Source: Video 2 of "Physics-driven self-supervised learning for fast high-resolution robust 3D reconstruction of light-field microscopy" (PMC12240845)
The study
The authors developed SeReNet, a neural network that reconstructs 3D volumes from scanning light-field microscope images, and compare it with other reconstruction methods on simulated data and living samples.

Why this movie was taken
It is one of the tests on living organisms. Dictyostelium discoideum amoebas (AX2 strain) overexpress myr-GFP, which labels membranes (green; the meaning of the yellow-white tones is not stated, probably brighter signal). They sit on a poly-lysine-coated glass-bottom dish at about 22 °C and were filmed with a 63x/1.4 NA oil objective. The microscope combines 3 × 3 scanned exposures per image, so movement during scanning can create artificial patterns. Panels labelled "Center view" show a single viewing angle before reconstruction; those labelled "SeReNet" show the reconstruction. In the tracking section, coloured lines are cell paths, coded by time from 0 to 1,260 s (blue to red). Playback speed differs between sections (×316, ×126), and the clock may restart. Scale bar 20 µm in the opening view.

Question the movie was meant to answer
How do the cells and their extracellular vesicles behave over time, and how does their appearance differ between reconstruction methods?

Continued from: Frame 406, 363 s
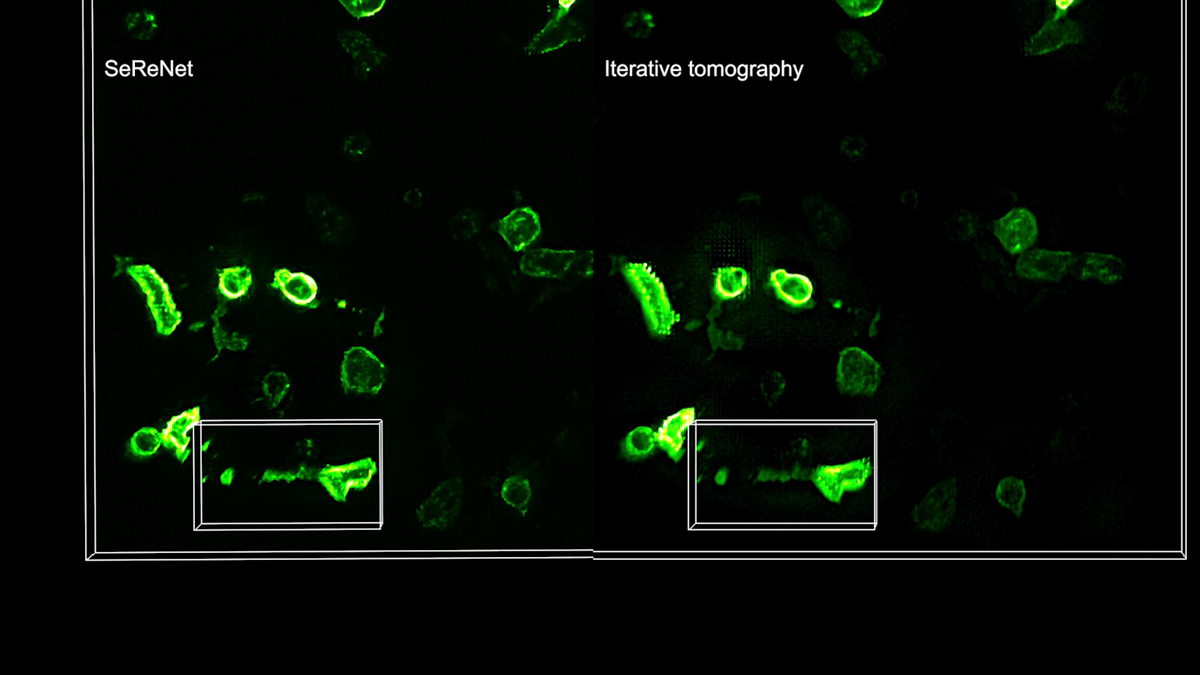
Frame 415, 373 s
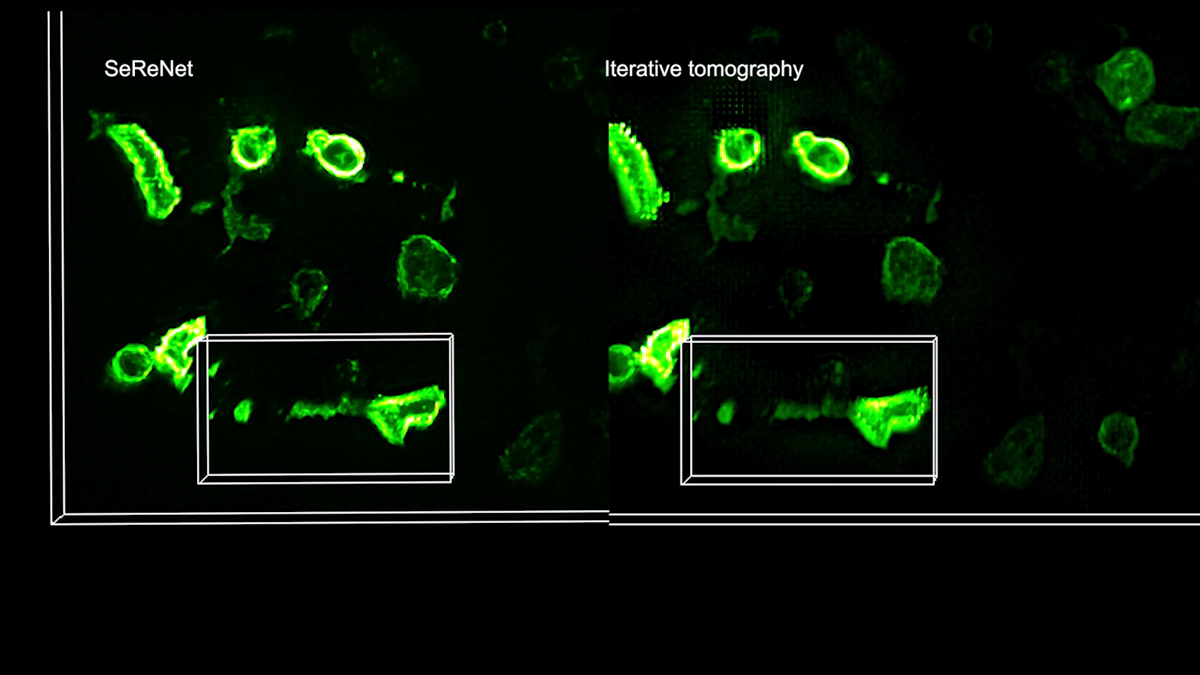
The amoebas are still held at one instant; they only appear larger, so crawling and vesicle release remain untested.

The closer view makes the tailed cell's strand harder to interpret. Its edge is scalloped at a fairly even spacing, somewhat like the teeth that iterative tomography leaves on the cell's broad end, and SeReNet softens the scallops without removing them. A stretched membrane tube can bead evenly, but a strand recoiling or swaying during the 3 × 3 scan could look similar. I therefore leaned too hard on this beading as evidence of a tube breaking up; the separate compact body beyond the strand's tip is better evidence of detached membrane.

A faint cluster of spots also lies beside the strand in both reconstructions. It could be shed vesicles or part of a dim cell at another depth. Vesicles stuck to the dish should stay in place, whereas a cell should change shape or move.

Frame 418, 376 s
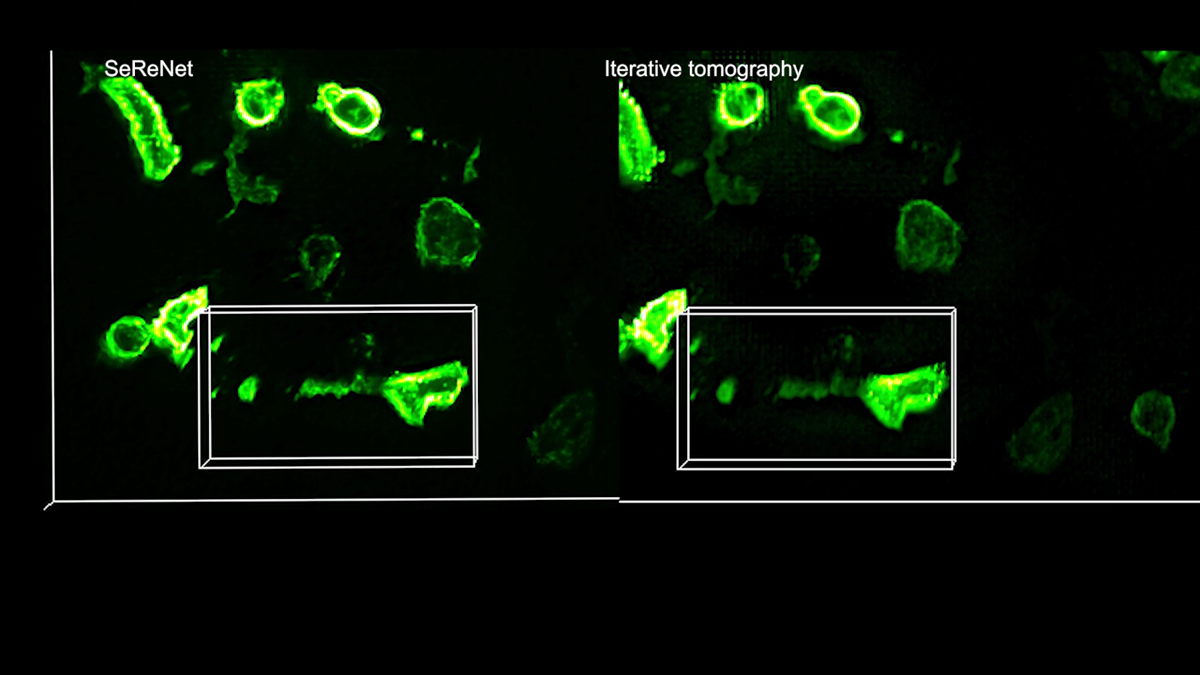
The amoebas are still held at one instant, and only the view moves closer, so crawling and shedding remain untested.

The enlarged strand helps to judge what the tailed cell is trailing. It is about 18 µm long, wavy and mostly 1 to 2 µm wide in SeReNet; in tomography it is broader and more ragged. A true retraction fibre is usually thinner than a micrometre, but blur and sideways movement during the 3 × 3 scan would widen it, and the narrowest stretches are already near 1 µm. A retraction fibre therefore remains likely, while a thin drawn-out tail or a strip of membrane stuck to the poly-lysine cannot be excluded.

The strand dims at two places, about midway along it and where it meets the cell body. These links may be thinning before they part, or they may rise out of the sharpest depth toward a thicker cell. If they are parting, gaps should open there as the cell moves off, leaving the pieces behind.

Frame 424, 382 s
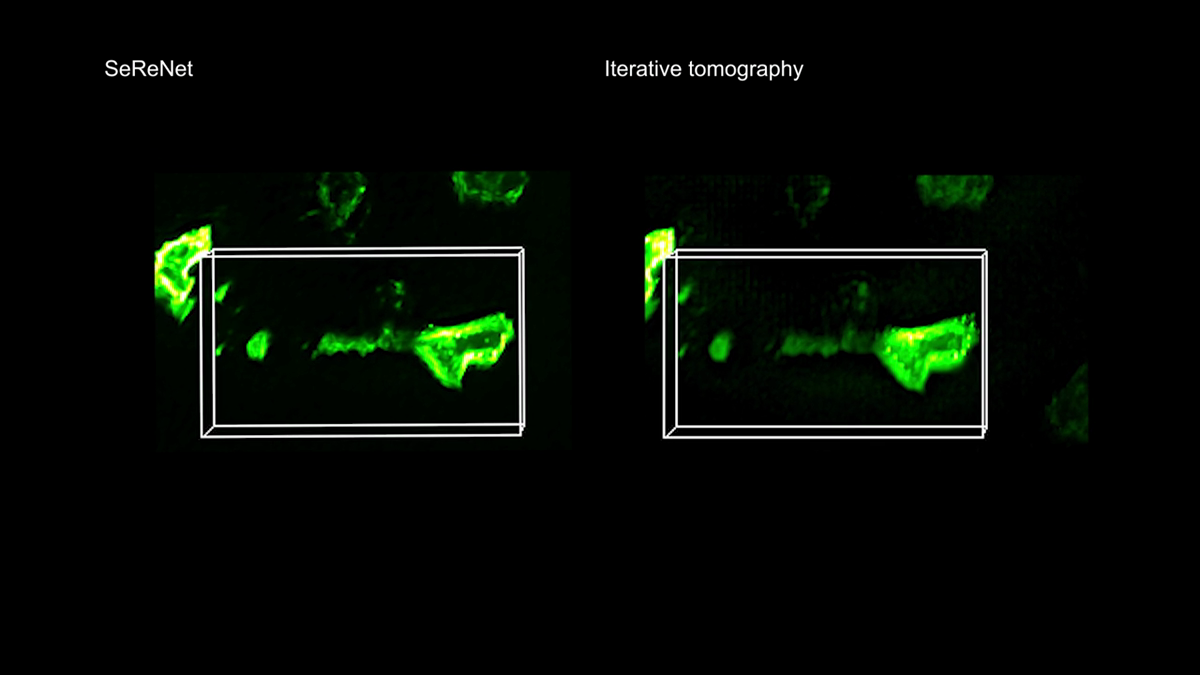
The amoebas are still held at one instant. Neighbours are cropped away around the box rather than crawling off, so shedding still has no time evidence.

The closer view suggests that the tailed cell's trail contains more than small vesicles. The detached compact body beyond the strand is nearly 4 µm across. Migrasomes, the vesicles that grow on retraction fibres in other cells, are usually about 0.5 to 3 µm. Dictyostelium also makes migrasomes, which grow larger in freely crawling cells than under agar (PMC12887596), so this piece could be a large one. A torn-off cell fragment or a flattened membrane patch fits too, and blur could enlarge it. Tiny spots between it and the strand's tapered free end suggest a trail breaking up far from the cell.

The cell body splits into two lobes around a notch, perhaps two pseudopods. SeReNet shows a membrane rim around a darker interior, so the lobes probably contain cytoplasm. Which lobe leads needs motion.

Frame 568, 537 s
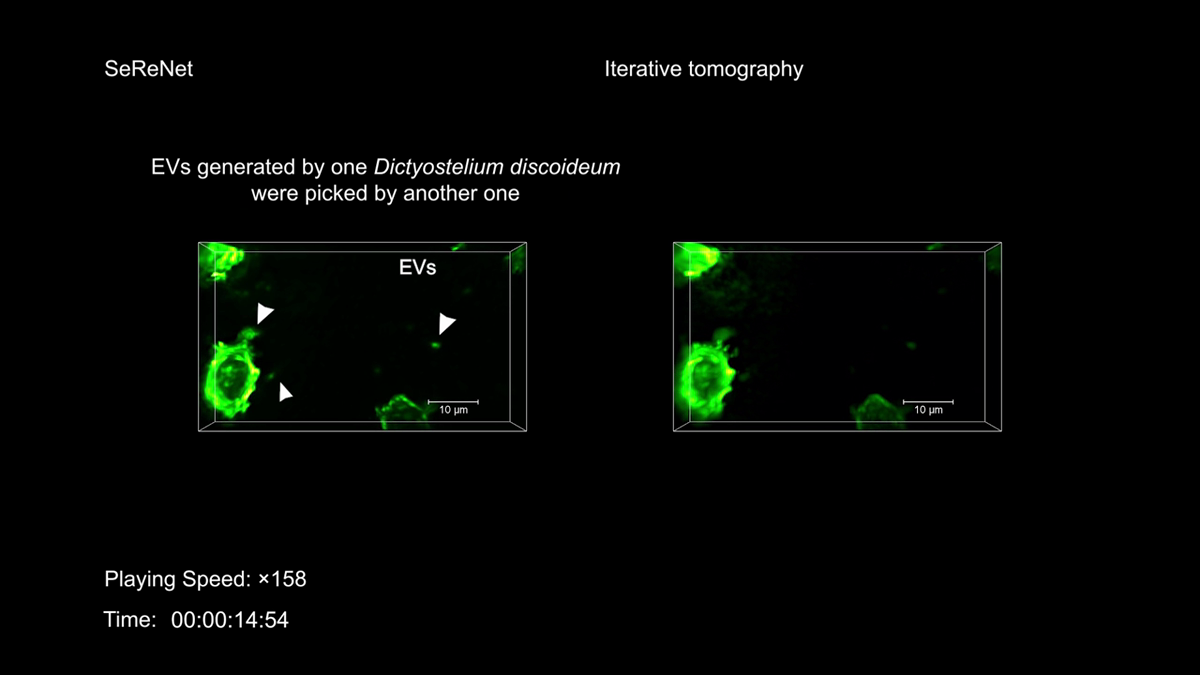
The amoebas now shed membrane, and one of them takes some of it up. As the tailed cell leaves, its strand, which the movie labels a retraction fibre, parts midway by 0:06. The far piece shortens from about 10 µm into a round body about 3 µm across by 1:03, while the near piece breaks into dots some 3 µm apart. Dictyostelium migrasomes also grow more circular with time (PMC12887596).

A bright cell enters at 2:37. At 4:12 it lies over the round body and dots, yet leaves them in place. It draws out a second fibre, a diagonal strand that is a row of dots by about 5:30, so shedding recurs.

A dimmer cell reaches the body before 7:00, pulls back, then returns. At 10:11 its concave edge holds the body; at 10:48 a bright round spot lies inside its outline in both reconstructions, nearly 2 µm from where the body sat, and by 11:07 it is smeared. Once the cell moves on, at 12:23, the body is gone. This sequence fits phagocytosis, although a spot riding on top of the cell would look similar without a side view.

The larger body stays in place, though bright cells touch it at 3:34 and 14:54.

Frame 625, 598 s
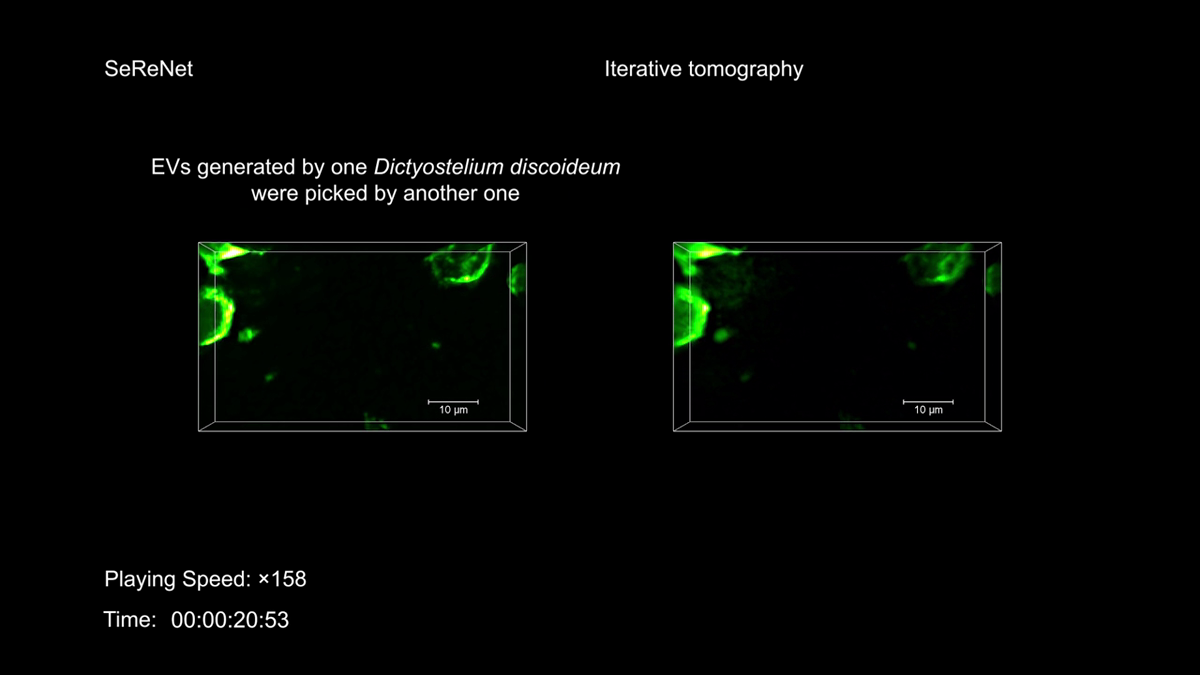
The amoebas keep crawling while the shed membrane stays fixed to the dish, and no uptake is visible in these six minutes. All three marked vesicles hold their places from 14:54 to 20:53. The bright cell that touched the largest one backs off by about 15:51, shifts down and then up past it, and ends only a few micrometres away, leaving it behind. Contact therefore does not guarantee capture. The body, now about 2 to 3 µm across, may be too firmly stuck, or this cell may never have formed a phagocytic cup; the frames cannot separate these.

The body is smaller and dimmer than at the start, but still distinct at 20:53, and the small dots also persist. Bleaching is therefore too slow to explain the earlier round body's abrupt loss, which supports removal by a cell.

The bright cell's ragged edge smooths within a minute, consistent with transient protrusions or scan motion. Meanwhile, a dim cell advances near the lower edge and withdraws by about 16:48, and another enters at the upper edge without leaving a visible trail.

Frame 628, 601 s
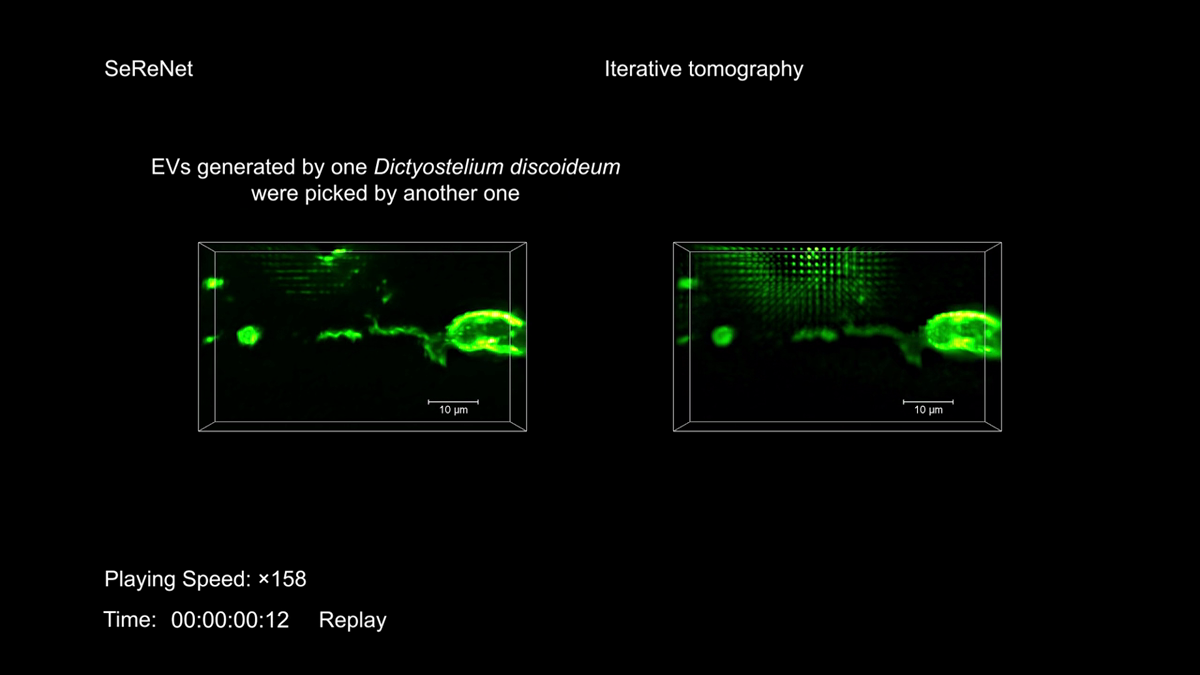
The amoebas have not regrown their trail: the clock has restarted at 0:12 and this is a replay. Comparing its start with 20:53 shows what became of the shed membrane. At 0:12 the departing cell still seems joined to an irregular strand about 15 µm long, with a small triangular sheet near its rear. Beyond a narrow gap lies a separate piece about 9 µm long, then the larger round body about 4 µm across.

That body sits in the same place at 20:53, though smaller and dimmer, so it was already free and stuck. The strand and separate piece are gone by then, with only a small dot near the sheet's old position. The smaller round body that was later lost is not yet present; in the first pass it formed where the separate piece lies here, as that piece shortened and rounded up.

In SeReNet much of the strand is only about a micrometre wide, as expected for a retraction fibre near the limit of what can be resolved. The caption asserts pickup by another cell, but this frame precedes it.

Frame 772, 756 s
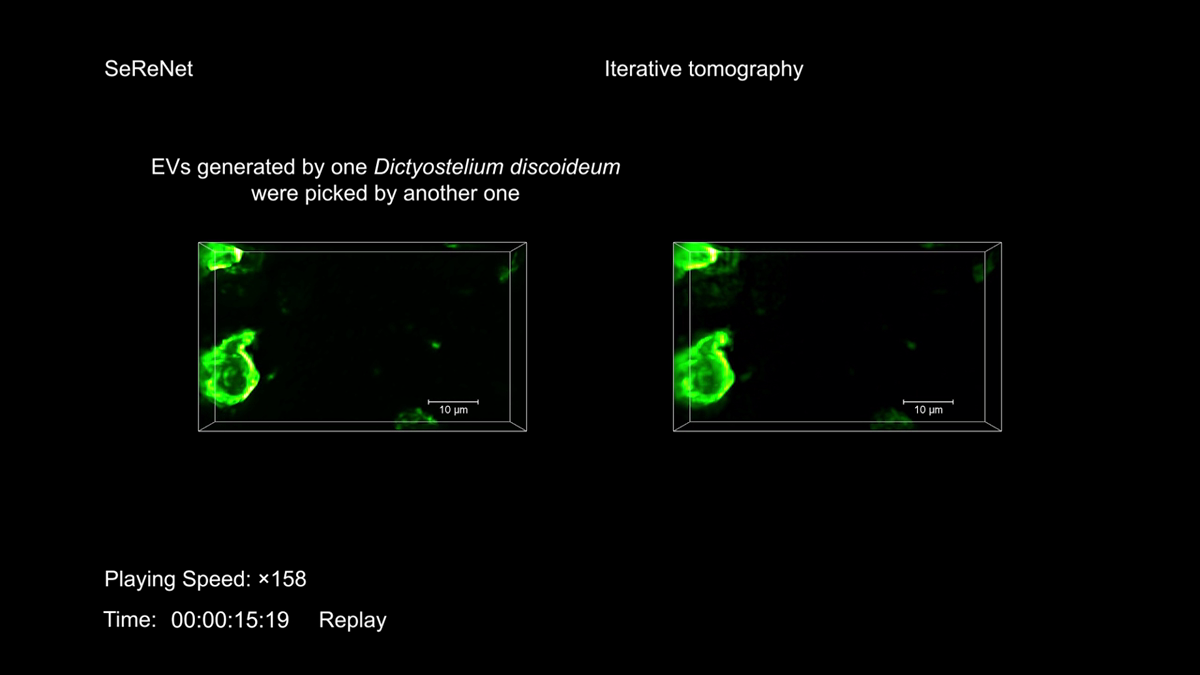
The replay shows the dim amoeba collecting shed membrane over two visits. By 1:28 the trail has broken up: the separate piece has rounded into a body about 3 µm across, and the strand into three dots. They hold their places until 8:05, although the bright cell covers them at 3:59–4:18 while laying its own trail. Being covered is therefore not enough for capture.

The dim cell overlaps the body at 6:49–7:27, and two dots of the diagonal trail are gone afterwards. It pulls back by 7:46, leaving the body, then returns over the dots at 8:24. At 10:17 the body sits in a notch in the cell's margin, at 10:36 it is a bright lump in the rim, and at 10:55 bright material lies inside the outline instead. A small dot probably shifts about 3 µm as the cell passes, as if pulled.

By 12:48 the cell is about 17 µm away, and the body and most nearby dots are gone. A dot just outside its path survives to 15:19, so bleaching or general detachment fits poorly. Phagocytosis is the best explanation, although carriage on top of the cell is not excluded.

At 15:19 a bright cell's curved arm overlaps the larger body, which the first pass showed is left behind.

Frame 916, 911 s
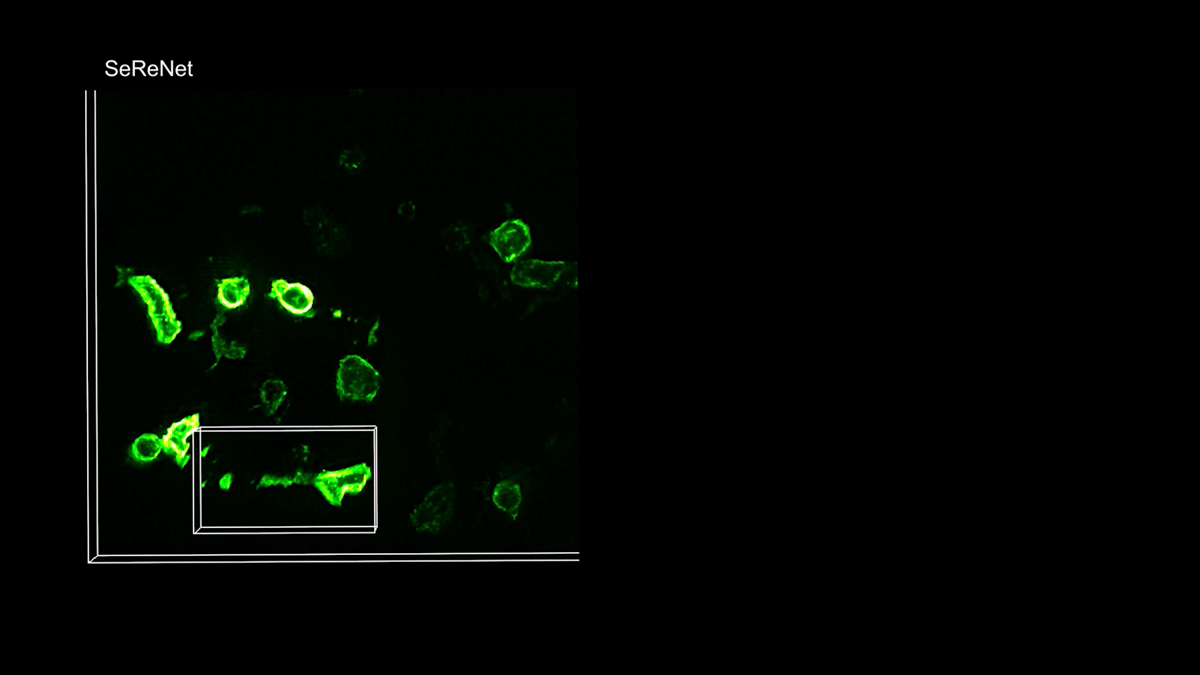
The larger shed body survives a second brush with the bright amoeba, so touching it is again not enough for capture. The arm that overlapped it at 15:19 is withdrawn by 17:51, leaving the body in place about 3 µm across, and it is still there at 20:22, when the cell has moved back up beside it. The arm may have been a transient pseudopod that found no grip, or the body may be too firmly bound to the poly-lysine. Two smaller dots also hold position, while another cell crawls in at the upper edge, leaving no visible trail.

The display then returns to a still of 0:00, so the tailed cell has not come back. Its strand is one wavy thread about 18 µm long joined to the rear, with a dim notch midway where a gap was already present at 0:12; it probably began breaking within seconds. SeReNet shows it thinner than tomography does, consistent with a retraction fibre. The larger body is already free here, so its release was never recorded and its parent cell remains inferred.

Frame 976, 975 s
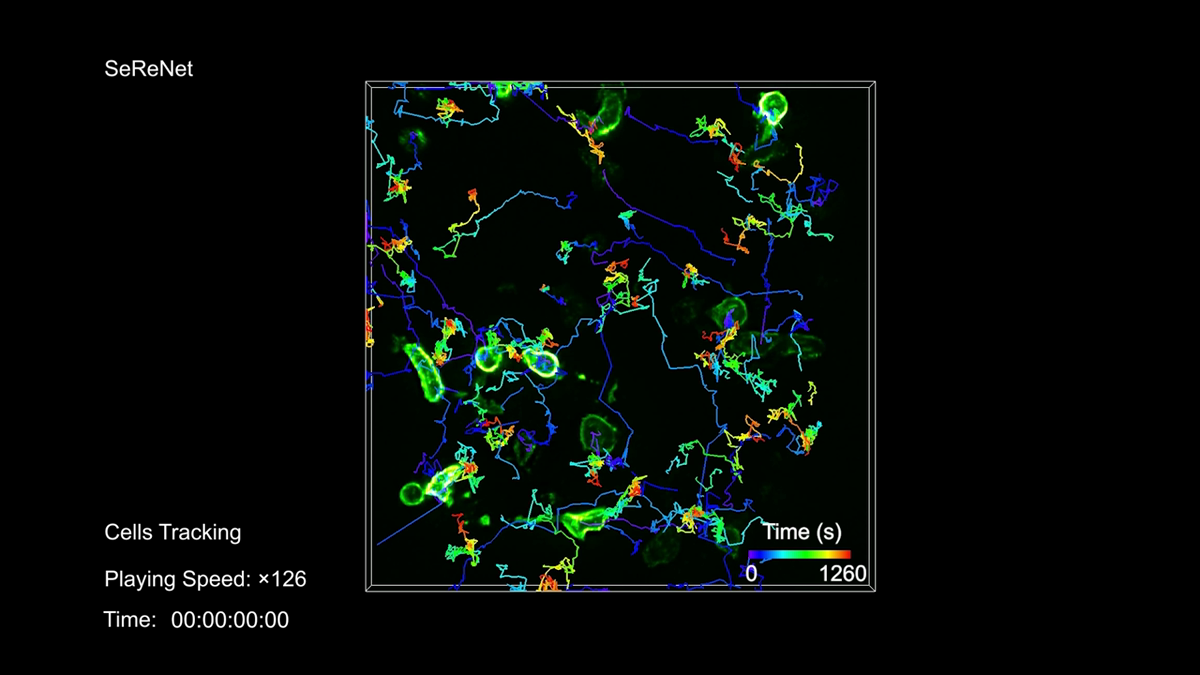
The amoebas' paths suggest that persistent crawling gave way to local wandering over the 21 minutes. The cells are still shown at 0:00, but their full tracks are now laid over them. Many early segments run long and fairly straight for tens of micrometres, whereas late segments often fold into knots about a cell diameter across. This extends the low motility I noted from a few compact cells to much of the field.

The paths share no obvious direction or meeting point, which argues against chemotaxis to one source or aggregation here. The cells probably stopped keeping one dominant front, so competing pseudopods moved them little; stronger adhesion to poly-lysine or light stress could contribute. Shape changes and tracking error would also jitter a stationary cell's track, so the knots need not all be crawling.

Tracks outnumber the visible cells, so some probably belong to later arrivals or are fragments. One ruler-straight early segment of roughly 30 µm near the lower corner may be a linking error rather than rapid crawling.

